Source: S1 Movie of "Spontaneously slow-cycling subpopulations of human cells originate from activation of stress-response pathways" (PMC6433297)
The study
The authors use live imaging and RNA sequencing to study why some cells in a genetically identical human cell population cycle more slowly than others, and how the ability to enter a non-cycling state relates to what cells do under stress.

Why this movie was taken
It is the control for a set comparing wild-type and p21-knockout cells, with or without added stress. The cells are wild-type MCF10A (immortalized, non-transformed human epithelial cells) given only DMSO at the start of the movie. The greyscale signal is the CDK2 activity sensor DHB-mVenus; activity is read as the ratio of cytoplasmic to nuclear fluorescence, so a brighter nucleus than cytoplasm means low activity and the reverse means high activity. Wide-field imaging, 10x objective, single panel, one frame every 12 min. The printed clock runs from 0.2 to 36 h, although the caption says 50 h. No scale bar.

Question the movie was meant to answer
What becomes of individual wild-type cells over time without added stress, including whether they divide or die, and how does the sensor signal behave in them?

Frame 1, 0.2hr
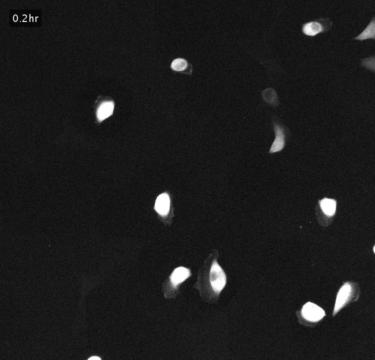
These are sparse MCF10A breast epithelial cells, each deciding for itself whether to commit to another division cycle. They carry DHB-mVenus, a CDK substrate fragment: when CDK2 bound to cyclin E or A phosphorylates it, it is exported from the nucleus, and when CDK2 is quiet it stays in. In earlier work on these cells, some daughters rebuilt CDK2 activity straight after mitosis, whereas others paused in a CDK2-low state because p21, often induced by leftover replication damage, inhibited the kinase. With p21 intact and only DMSO added, this movie tests how often unstressed cells cycle, pause or die.

The population looks unsynchronized. At least three cells, including the large one with a broad thin skirt, have a rounded, darker nucleus inside a brighter cell body, so they have probably exported the sensor and have high CDK2 activity. In many others the compact body is saturated, so nucleus and thick surrounding cytoplasm cannot be separated; that brightness should not be read as low CDK2. Total brightness also differs widely between cells, probably reflecting expression level. Most cells are spread, with a thin one-sided lamella, and one tapers to a tail, shapes typical of migrating epithelial cells. None is clearly in mitosis or fragmenting.

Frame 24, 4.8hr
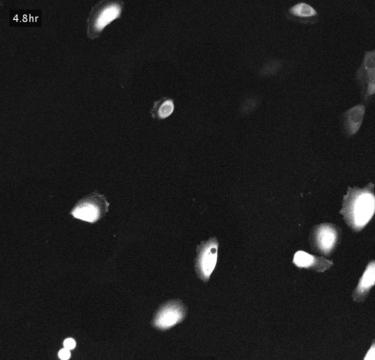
One unstressed cell has probably just divided. Near the lower edge, two small, equal, very bright spheres now touch where a single compact cell with little lamella sat 48 minutes earlier, about the time a human epithelial cell needs to round up and split. Their smooth outlines and lack of fragments favour new daughters over a dying cell, though respreading must confirm it. Since the sensor mixes through the cell when the nuclear envelope breaks down, these saturated spheres say nothing yet about whether either daughter will rebuild CDK2 activity.

The other cells mostly migrate and repeatedly reshape their lamellae. They meet and part without forming lasting islands, so some cells have entered or left the field. A dim cell, probably the same one throughout, keeps its nucleus darker than its surrounding cytoplasm, consistent with sustained CDK2 activity. Small round dark holes in some bright cells are too small for nuclei; they are probably sensor-excluding vacuoles, perhaps macropinosomes. No cell visibly dies.

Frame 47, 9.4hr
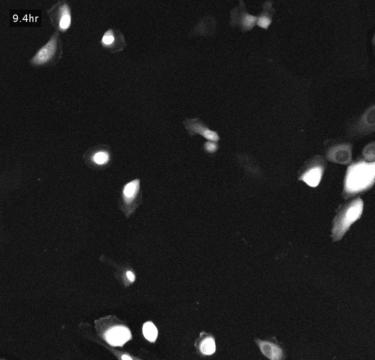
Several unstressed cells have completed a cycle, and their daughters restart with CDK2 apparently low. Between about 7 and 9 h, at least four cells divide: each becomes a sphere, then a pair of equal spheres, and its daughters put out lamellae within about an hour. This supports reading the earlier spheres as a division, although those two left the field before respreading. Two mothers had nuclei darker than their cytoplasm, as expected if CDK2 activity was high before mitosis.

Most new daughters now show a compact bright centre in a dim skirt. As the nuclear envelope reforms and mitotic cyclins are degraded, unphosphorylated sensor probably re-enters the nucleus, although saturation and cell thickness exaggerate the contrast. A small dim cell that crawled in at the lower edge near 8.2 h looks the same, but its birth was not seen. It is too early to tell which of these will pause and which will rebuild CDK2 activity.

The dim cells near the right edge keep dark nuclei, so they are probably CDK2-high but not yet in mitosis. One division is less clear: a cell near the lower centre is a sphere from 5.8 to 6.4 h and two touching bodies at 6.6 h, yet looks like one spreading cell again by 7 h. Its furrow may have regressed, or one daughter may hide the other. No cell visibly dies.

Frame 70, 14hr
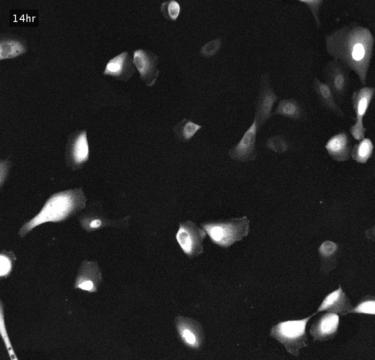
The unstressed population keeps dividing, and cells born in the same few hours now seem to differ in CDK2 state. Two dim right-hand cells that had kept dark, probably CDK2-high nuclei for hours divide almost together: one is a sphere from 11.6 h, the other at 12 h, and both are pairs by 12.2 h. By 13 to 14 h their daughters have nuclei slightly brighter than their cytoplasm, so the sensor has probably returned as CDK2 activity collapsed at mitotic exit. Two bright cells just below them also cleave, by 10.8 and 11.2 h, and some of their daughters draw apart on thin bridges.

A bright cell at the lower edge splits into two spheres by 10 h. One probable daughter still has a bright nucleus at 14 h, so CDK2 has stayed low for about four hours, too short to call quiescence. The small dim cell that entered near 8.2 h has also kept its nucleus bright throughout, now for nearly six hours. In contrast, a cell with a saturated centre at 9.4 h probably shows a darker nucleus from 11 h, consistent with CDK2 being rebuilt, although spreading could simply have unmasked it. p21 level may underlie this difference, but it is not imaged. No death is visible.

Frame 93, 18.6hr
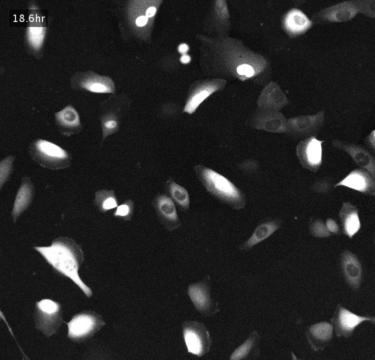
Sister cells and neighbours are now separating into cells that rebuild CDK2 activity and cells that hold it low. The dim daughters born at 12.2 h, next to the large broad-skirted cell, had nuclei brighter than cytoplasm at 14 h; the dim cells probably including them show darker nuclei by 18.6 h, so they have probably exported the sensor again and committed within about 6 h. A small daughter of the 7.8 h division, followed throughout, likewise shows a dark nucleus by 14.8 h. In contrast, the small dim cell left of centre keeps a compact bright nucleus, as it has since 8.2 h. Ten hours is too persistent for a mitotic-exit reset and suggests a p21-type pause. The large cell's bright, now bilobed centre may mean the same, or two nuclei.

Other cells complete a cycle: one with a dark nucleus until 17 h yields the two touching, bright-centred daughters left of centre, and another, near the top, becomes two equal spheres. A dark-nucleus cell near the lower edge is a sphere by 17.6 h and two daughters by 18.2 h, and a dim right-hand cell splits by 18.4 h. No death is evident.

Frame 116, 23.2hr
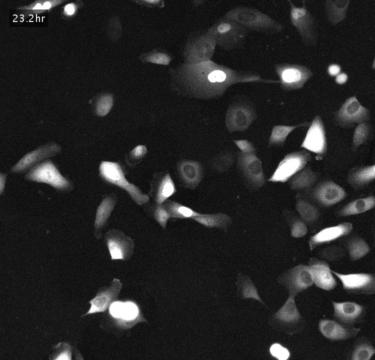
Cells holding high CDK2 activity now follow it through to mitosis. Two dark-nucleus cells that lay side by side near the centre each yield a pair of equal spheres, at 20.8 and 21 h, then respread. In one, a dark central figure at 20.2 h is probably condensed chromosomes excluding the sensor. That cell traces back to the 7.8 h division, so its whole cycle took about 13 h. The other is not its sister but a cell that crawled up beside it, so their near-matching timing cannot be read as inherited from one mother. Upper right, a cell with a dark nucleus until 22.4 h gives two spheres by 23 h. A large bright cell lower down is a sphere by 22 h, is lobed from 22.6 h and bilobed by 23.2 h, probably cleaving.

The broad, flat cell instead keeps two bright round bodies in its centre, which now look like two nuclei, with sensor retained in both. This suggests it is binucleate and CDK2-low; in other work, failed cytokinesis can induce p53 and p21 (PMC5287111), but neither is imaged here. Beside it, the small dim cell watched since 8.2 h still has a bright nucleus, after 15 h without dividing. Many dim cells to the right have dark nuclei, so are probably cycling. No death is evident.

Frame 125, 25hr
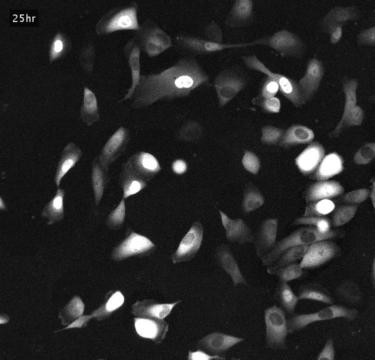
Divisions continue, and two cells with high CDK2 activity carry it into mitosis. Near the lower right, a cell with a dark nucleus at 23.4 h is a sphere at 23.8 h and two equal spheres at 24.2 h; its daughters are spreading by 24.4 h. The dim cell near the centre keeps its nucleus dark for most of the interval, then rounds up by 25 h, probably entering mitosis. At the left, a bright cell rounds up by 24.2 h and cleaves by 24.4 h. Its daughters are respreading at 24.6 h and still touch at a narrow point, perhaps a midbody bridge. They show compact bright centres, the usual mitotic-exit reset.

The earlier upper-right spheres respread as two cells, confirming that division. The bilobed bright cell at lower left also probably divided: one part elongates while the other stays rounded until 23.8 h, and by 24 h they lie as two separate saturated cells. A dimmer cell crossing them makes this less certain. The broad, probably binucleate cell still retains sensor in both nuclei, as does its small dim neighbour in its single nucleus, consistent with lasting CDK2-low pauses. No death is evident.

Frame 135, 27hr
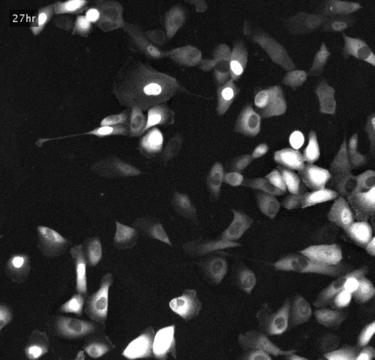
The unstressed population is now dividing in a burst, in which neighbouring cells sometimes enter mitosis within minutes of each other. At the right, two adjacent, equally bright cells are both spheres at 25.4 h, four touching spheres by 25.6 h, and respreading by 26 h. They came together only near 22 h and their origins are unresolved, so whether they are sisters with similar cycle lengths cannot be told. A third bright neighbour is a sphere by 26.2 h and cleaves by 26.6 h. At least four more cells elsewhere divide, and the dim central cell that rounded at 25 h yields two spreading daughters, confirming its division. Saturation hides the CDK2 state of the brightest mothers.

The left-hand daughters crawl apart on a long thin bridge that is last seen at 25.6 h and gone by 25.8 h, about 1.4 h after cleavage. This supports a midbody link, probably now severed by abscission, though a snapped retraction fibre is possible.

The broad, probably binucleate cell, two neighbours to its right and its small dim neighbour retain sensor in their nuclei throughout, so probably stay CDK2-low. No death is evident.

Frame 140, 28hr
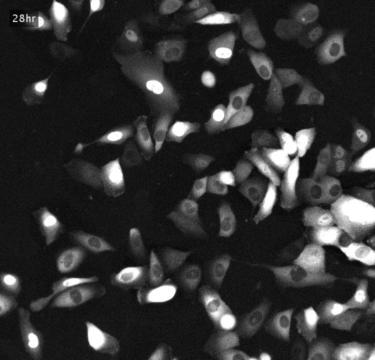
Daughters are still crawling apart on intercellular bridges, which supports the earlier abscission reading. At the upper left, two touching spheres become elongated cells by 27.4 h, draw out a long thread by 27.6 h, and by 28 h carry separate tapering tails. The bridge has thus probably been cut about an hour after the pair was seen as spheres, though tension may have snapped it.

CDK2-high cells still feed mitosis: below the bright-nucleus cells at upper centre, one with a dark nucleus at 27.6 h becomes a compact sphere by 28 h. A bright sphere in the right-hand cluster probably also splits, although crowding obscures its partner.

On the right, a cell retaining sensor in its nucleus, around probable dark nucleoli, sits beside two persistently dark nuclei. Their shared medium favours cell-intrinsic differences such as p21 level. The broad, probably binucleate cell and its two neighbours stay CDK2-low; even so, it elongates considerably, so low CDK2 does not mean immobility. No death is evident.

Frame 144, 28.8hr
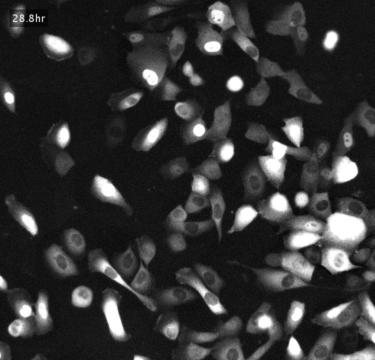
CDK2-high cells keep reaching mitosis, and here the switch from sensor export to envelope breakdown is visible. Of the two adjacent dark-nucleus cells on the right, one loses its nuclear outline by 28.6 h, its signal becoming even as sensor probably mixes through the cell, and is a compact sphere by 28.8 h. Its neighbour's nucleus stays dark, so shared high CDK2 activity does not set one common moment of entry.

Two other dark-nucleus cells, at the upper right and upper centre, become spheres by 28.4 and 28.8 h; the former is already elongating, probably in anaphase. The sphere seen at 28 h splits into two by 28.4 h, confirming that division; the daughters are starting to respread and still touch. A lower-left cell also rounds up, outcome pending.

The broad, probably binucleate cell and the right-hand cell with probable dark nucleoli still hold sensor in their nuclei, consistent with continued low CDK2. No death is evident.

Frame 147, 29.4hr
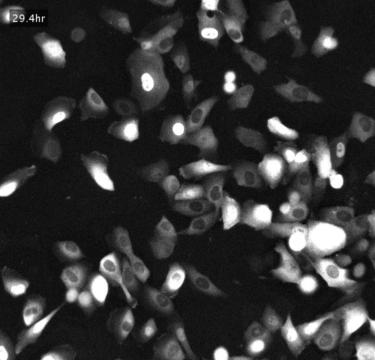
CDK2-high cells complete the mitoses they had just entered, showing how quickly this last stretch runs. Four rounded cells pending in the last note all split: the upper-right one by 29 h, the upper-centre one and the right-hand one that lost its nuclear outline by 29.2 h, and the lower-left one by 29.4 h. The upper-centre cell goes from sphere to equal pair in about 24 minutes, and the upper-right daughters are already respreading with bright centres.

Another entry is visible at the lower right: a long-tailed cell with a dark nucleus at 28.8 h shows even signal at 29 h, probably as envelope breakdown mixes the sensor, then withdraws its tail and is a sphere by 29.4 h. A saturated neighbour above it also rounds up, its earlier CDK2 state hidden.

The right-hand dark-nucleus neighbour still waits, apparently committed but not yet in mitosis. The broad, probably binucleate cell and the one with probable dark nucleoli keep sensor in their nuclei. The small dim cell beside the broad one, CDK2-low since 8.2 h, loses its spread body by 29.4 h and draws into a compact bright remnant, possibly starting to die. Farther right, a saturated cell spreads away from a smooth bright sphere by 29.2 h, either shed cytoplasm or an overlapping cell.

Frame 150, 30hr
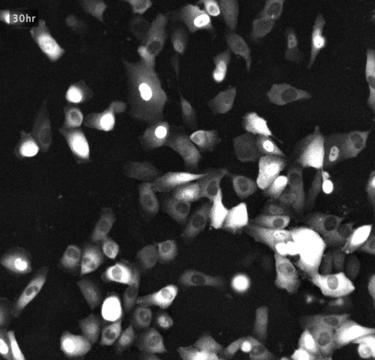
The newest daughters show the mitotic-exit reset as they reattach. In the right-hand cluster, two spheres seen at 29.4 h have separated by 29.6 h into spreading cells with compact bright centres, as expected if the sensor re-enters re-formed nuclei while CDK2 is low. The two dim daughters just below them also flatten within about 12-24 minutes, and the upper-centre pair elongates.

The saturated cell that had rounded up splits into two touching spheres by 29.6 h and remains a pair at 30 h. The formerly long-tailed cell has not divided: it stretches along a thin process at 29.8 h, then is probably the isolated sphere near that process's far tip at 30 h. A retraction fibre may have pulled a weakly attached mitotic cell, but its stage is unresolved.

The broad, probably binucleate cell and the one with probable dark nucleoli remain CDK2-low. The small CDK2-low cell beside the broad one is now only a compact bright body pressed against a dark-nucleus neighbour, as a dying, shrinking cell would be. The smooth sphere under the saturated right-hand cell stays tethered to it by a thread. Blurred patches at lower right from 29.8 h could be debris or a floating dead cell.

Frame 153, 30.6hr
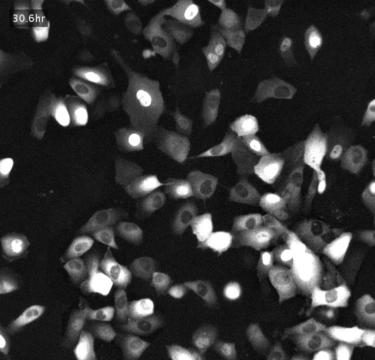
One cell probably dies while its neighbours finish dividing. The small cell that had held CDK2 low since 8.2 h, compact from 29.4 h, lengthens into an irregular bright body at 30.2 h, is two or three touching balls at 30.4 h, and is a detached round body with a smaller fragment by 30.6 h. Shrinkage followed by separation into smooth bodies suggests apoptosis; no caspase or DNA marker is imaged, and a neighbour partly overlaps it.

The newest daughters are moving through mitotic exit while few other cells enter mitosis, so the burst of divisions seems to ease. The two touching bright spheres beside the large saturated cell separate by 30.4 h and begin respreading, with compact bright centres. At upper centre, what are probably the daughters from 29.2 h show two distinct bright nuclei by 30.2 h. This supports reimport of sensor into re-formed nuclei, although one binucleate cell is also possible.

The isolated sphere stays round and undivided throughout, and if it is the long-tailed cell from 29.4 h, it has outlasted its neighbours' mitoses. Prolonged mitosis or simple detachment could explain this.

The broad, probably binucleate cell and the right-hand cell with probable dark nucleoli keep sensor in their nuclei; the latter's dark-nucleus neighbour still has not entered mitosis. The tethered sphere under the saturated cell shrinks.

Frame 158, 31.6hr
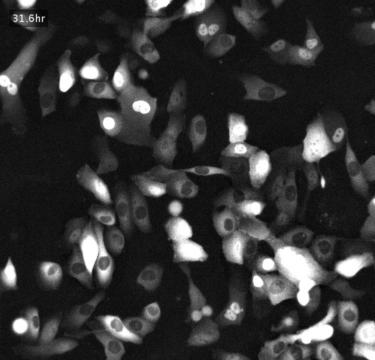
The long-rounded cell now leaves mitosis apparently without dividing. It is a smooth sphere until 31 h, then flattens by 31.4 h as one body containing a cluster of several bright nuclear lobes. Sensor has probably returned to fragmented nuclei, as in mitotic slippage or a multipolar, failed division. This favours prolonged mitosis over simple detachment; DNA damage or missegregation is possible but not imaged.

At upper centre, the two nuclei from the earlier pair still share one broadening body, so cytokinesis probably failed or regressed there too. Such errors could explain the broad binucleate cell, whose nuclei still retain sensor, as do those of another large, apparently binucleate cell entering at the left edge.

Normal divisions continue. A dark-nucleus cell at 31 h is a sphere at 31.2 h and two small spheres by 31.6 h; another, above two saturated cells, loses its nuclear outline by 31.4 h and rounds up. The right-hand dark-nucleus neighbour still waits. The small dead-looking remnant beside the broad cell persists as a round ball, with no nucleus or lamella. The body tethered to the saturated right-hand cell shrinks to a small spindle, so it is losing volume rather than respreading as a daughter would. No further cell is seen fragmenting.

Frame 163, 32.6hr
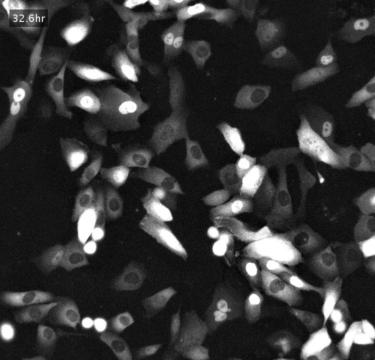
The unstressed population is in another wave of mitosis, and CDK2-high cells run the last stretch in near-parallel. Three cells with dark nuclei, at the lower left, beside the left-hand saturated cell and at the lower right, become spheres at 32 to 32.2 h and equal pairs by 32.4 to 32.6 h. The second shows a small dark central figure at 32 h, probably chromosomes excluding the sensor as the envelope breaks down. A fourth, left of the right-hand cluster, is the long-waiting dark-nucleus neighbour. It shrinks around its nucleus at 32 h, is a sphere by 32.2 h and probably divides by 32.6 h, about 3.6 h after the cell beside it entered mitosis; a contracting saturated neighbour, the one with probable dark nucleoli, overlaps it.

The dim small spheres of 31.6 h flatten, confirming that division. Daughters next to the large saturated cell spread with bright nuclei, the usual low-CDK2 reset. The rounded cell above two saturated cells has not clearly split.

The multilobed cell stays undivided, its lobes and the broad binucleate cell's nuclei still retaining sensor, so exit without division probably leaves CDK2 low. No new death is clear.

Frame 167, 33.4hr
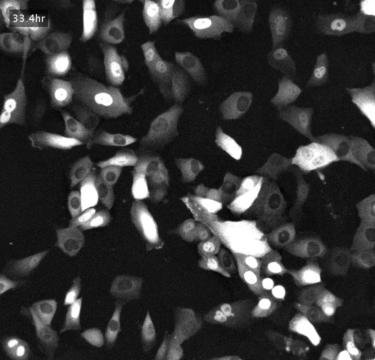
One cell shows the whole last stretch, from CDK2-high to two daughters, in under an hour. Below the large saturated cell, its nucleus is dark at 32.6 h; by 32.8 h the signal is even, as the sensor mixes after probable envelope breakdown. It contracts, is nearly round at 33.2 h and is two spheres by 33.4 h. A dim cell farther up rounds at 32.8 h, splits by 33 h and is already flattening. The earlier left-hand sphere pairs respread, confirming those divisions.

At the lower-left edge, a sphere flattens by 33.2 h into what looks like one body with two bright nuclei, so cytokinesis probably failed, though closely touching daughters are possible.

The broad binucleate and multilobed cells still retain nuclear sensor. However, the upper-centre paired nuclei fade toward cytoplasmic brightness, perhaps as CDK2 rebuilds; failed division may therefore not always leave CDK2 low, as I suggested. Bright granules in a dim patch at lower right could be debris or a dying cell; no intact cell is seen fragmenting.

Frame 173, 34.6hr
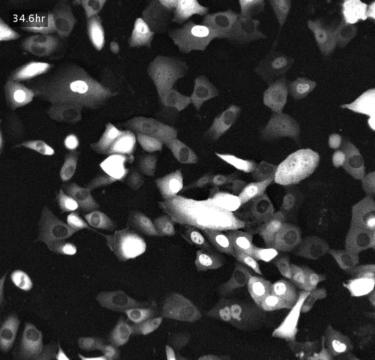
CDK2-high cells are still being drawn into mitosis, some after long waits. At the upper right, a cell whose nucleus had been dark since at least 29.6 h, next to the saturated cell with the tethered fragment, now divides: its signal becomes even by 33.8 h, it is a sphere at 34 h and two spheres by 34.4 h. High CDK2 activity therefore marks commitment, but not a fixed delay to division. A dark-nucleus cell right of the large saturated cell follows the same course, splitting by 34.2 h, and its daughters flatten within about 24 minutes. A lower-left cell also divides, and another cell at the left goes from a dark nucleus at 34.4 h to a sphere at 34.6 h. The bright spheres of 33.4 h respread with bright nuclei, the usual low-CDK2 reset.

The broad binucleate and multilobed cells still retain nuclear sensor, whereas the upper-centre pair of nuclei fades to cytoplasmic brightness by 34.2 h. The saturated cell with the fragment shows two round nuclei with dark nucleoli, so it too is probably binucleate. It contracts into a smooth oval but keeps its nucleoli, which argues against mitotic entry; its tethered fragment has gone by 34.2 h. The possible binucleate cell at the lower-left edge is lost from view. No new death is clear.

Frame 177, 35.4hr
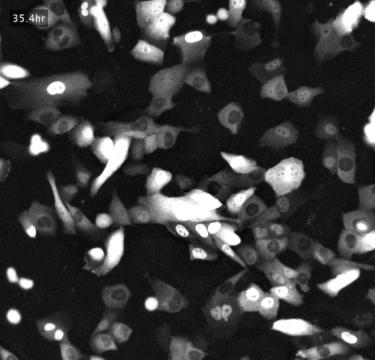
CDK2-high cells are still entering mitosis in quick succession, and two left-hand neighbours divide almost together. The sphere seen at 34.6 h becomes a pair by 35 h, while the adjacent elongated cell rounds up by 34.8 h and also cleaves by 35.2 h, leaving four touching daughters. They met by crawling near 33.6 h, so they need not be sisters. At lower left, a cell whose dark central figure probably marks condensed chromosomes excluding the sensor rounds up and splits by 35.2 h. Dark-nucleus cells below it and at lower centre are spheres by 35.4 h, still undivided, while a sphere at the top splits.

The daughters of the upper-right cell that divided at 34.4 h flatten with nuclei brighter than cytoplasm, confirming its division and their low-CDK2 reset. The saturated, probably binucleate cell with dark nucleoli respreads undivided, so its contraction was not mitotic rounding. A lower-left body with two bright nuclei may be the lost binucleate cell returning. The broad binucleate and multilobed cells still retain nuclear sensor. No new death is clear.

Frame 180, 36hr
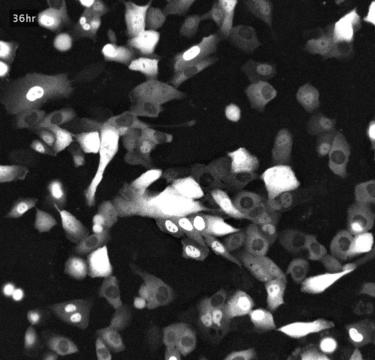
CDK2-high cells are still entering and finishing mitosis as the clock runs out. Above centre, an isolated cell keeps a dark nucleus until 35.6 h, shows even signal at 35.8 h as its envelope probably breaks down, and is a sphere by 36 h. An upper-left cell with a dark nucleus also rounds up, its outcome pending. The lower-centre and lower-left spheres of 35.4 h both split, as does one beside the tip of the saturated cluster. The lower-left daughters already spread with bright centres, the usual low-CDK2 reset.

The lower-left body with two bright nuclei flattens into what looks like one shared cytoplasm, favouring failed cytokinesis. This cell, the broad binucleate one, the multilobed one and the bright-nucleus group below the cluster all retain nuclear sensor, probably in a CDK2-low state.

Without added stress, these cells therefore mostly cycle, some hold CDK2 low, a few appear to fail division, and one long-paused cell probably died near 30 h. No new death is clear, though cells leaving the field were not followed.

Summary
Each MCF10A cell decides separately whether to rebuild CDK2 activity after mitosis. When CDK2 is active, phosphorylated DHB leaves the nucleus; when it is quiet, the sensor stays in. Sparse, unsynchronized cells cover about 4% of the field at the start and about 36% near 35 h, through repeated divisions and some immigration.

Divisions recur from 4.8 h onward and are most frequent after about 23 h, with clusters near 25-27, 29 and 32-35 h. The usual course is a dark, CDK2-high nucleus, then even signal as the envelope probably breaks down, a sphere, two spheres and respreading, often within an hour. Daughters then show bright nuclei, as expected when mitotic exit lowers CDK2. One daughter was followed from birth at 7.8 h, through a dark nucleus by 14.8 h, to its own division at 20.8 h, a cycle of about 13 h. Other cells keep the sensor nuclear for hours. In earlier work on these cells, p21 regulates this choice and carried-over replication errors explain about half of CDK2-low passages (PMC5608403); p21 is not imaged here. A few cells are binucleate or multilobed, some after a division that visibly failed.

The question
Unstressed wild-type cells mostly divide, and death is rare: one probable death is seen, at 29.4-30.6 h, in a cell that had held CDK2 low for 21 h. CDK2 appears high before mitosis, falls at exit, then either rises again or stays low. Sphere pairs at 23.2, 32.6 and 36 h show divisions; dark and bright nuclei side by side at 28.8 and 36 h show the differing CDK2 states.

The movie answers this partly. Division is clear, but saturation hides the sensor in many bright cells, migration prevents complete lineages, and the clock stops at 36 h rather than 50 h. Granular patches at lower right and a shrinking tethered body at the right leave a second death possible. One movie cannot show p21's role or the effect of stress; that needs the companion movies.

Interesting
1. A small cell keeps a bright nucleus from 8.2 to 29.2 h without dividing, then contracts and separates into round bodies by 30.6 h. Dying cells in the stressed companion movie also break into round bodies. A deep CDK2-low state may have ended in apoptosis, or damage may have caused both. Confidence is high for the long pause and moderate for the death, which a neighbour partly hides. Imaging p21 with a caspase reporter, in wild-type and p21-knockout cells, would test it.

2. The broad, apparently binucleate cell keeps nuclear sensor from its entry near 11.4 h to 36 h, and a multilobed cell does so from 31.4 h, after nearly two hours rounded up. In other work, failed cytokinesis and prolonged mitosis can each trigger p53- and p21-dependent arrest (PMC5287111, PMC4946878), although cytokinesis failure alone does not always do so (PMC554097). The upper-centre pair of nuclei faded to cytoplasmic brightness by 34.2 h, so CDK2 may recover. Confidence is high for the persistence and low for the cause. Histone and membrane markers with p21, repeated in p21-knockout cells, would test it.

3. Of two adjacent dark-nucleus cells on the right, one enters mitosis at 28.6 h and the other near 32 h, whereas two unrelated neighbours divide 12 minutes apart, at 20.8 and 21 h. Adjacency and close timing are therefore poor guides to kinship, and high CDK2 does not fix the delay to mitosis. The later cell may have been earlier in S/G2 or held by a checkpoint. Confidence in the timings is moderate to high. A PCNA marker with DNA-damage and cyclin B1 reporters would locate the delay.

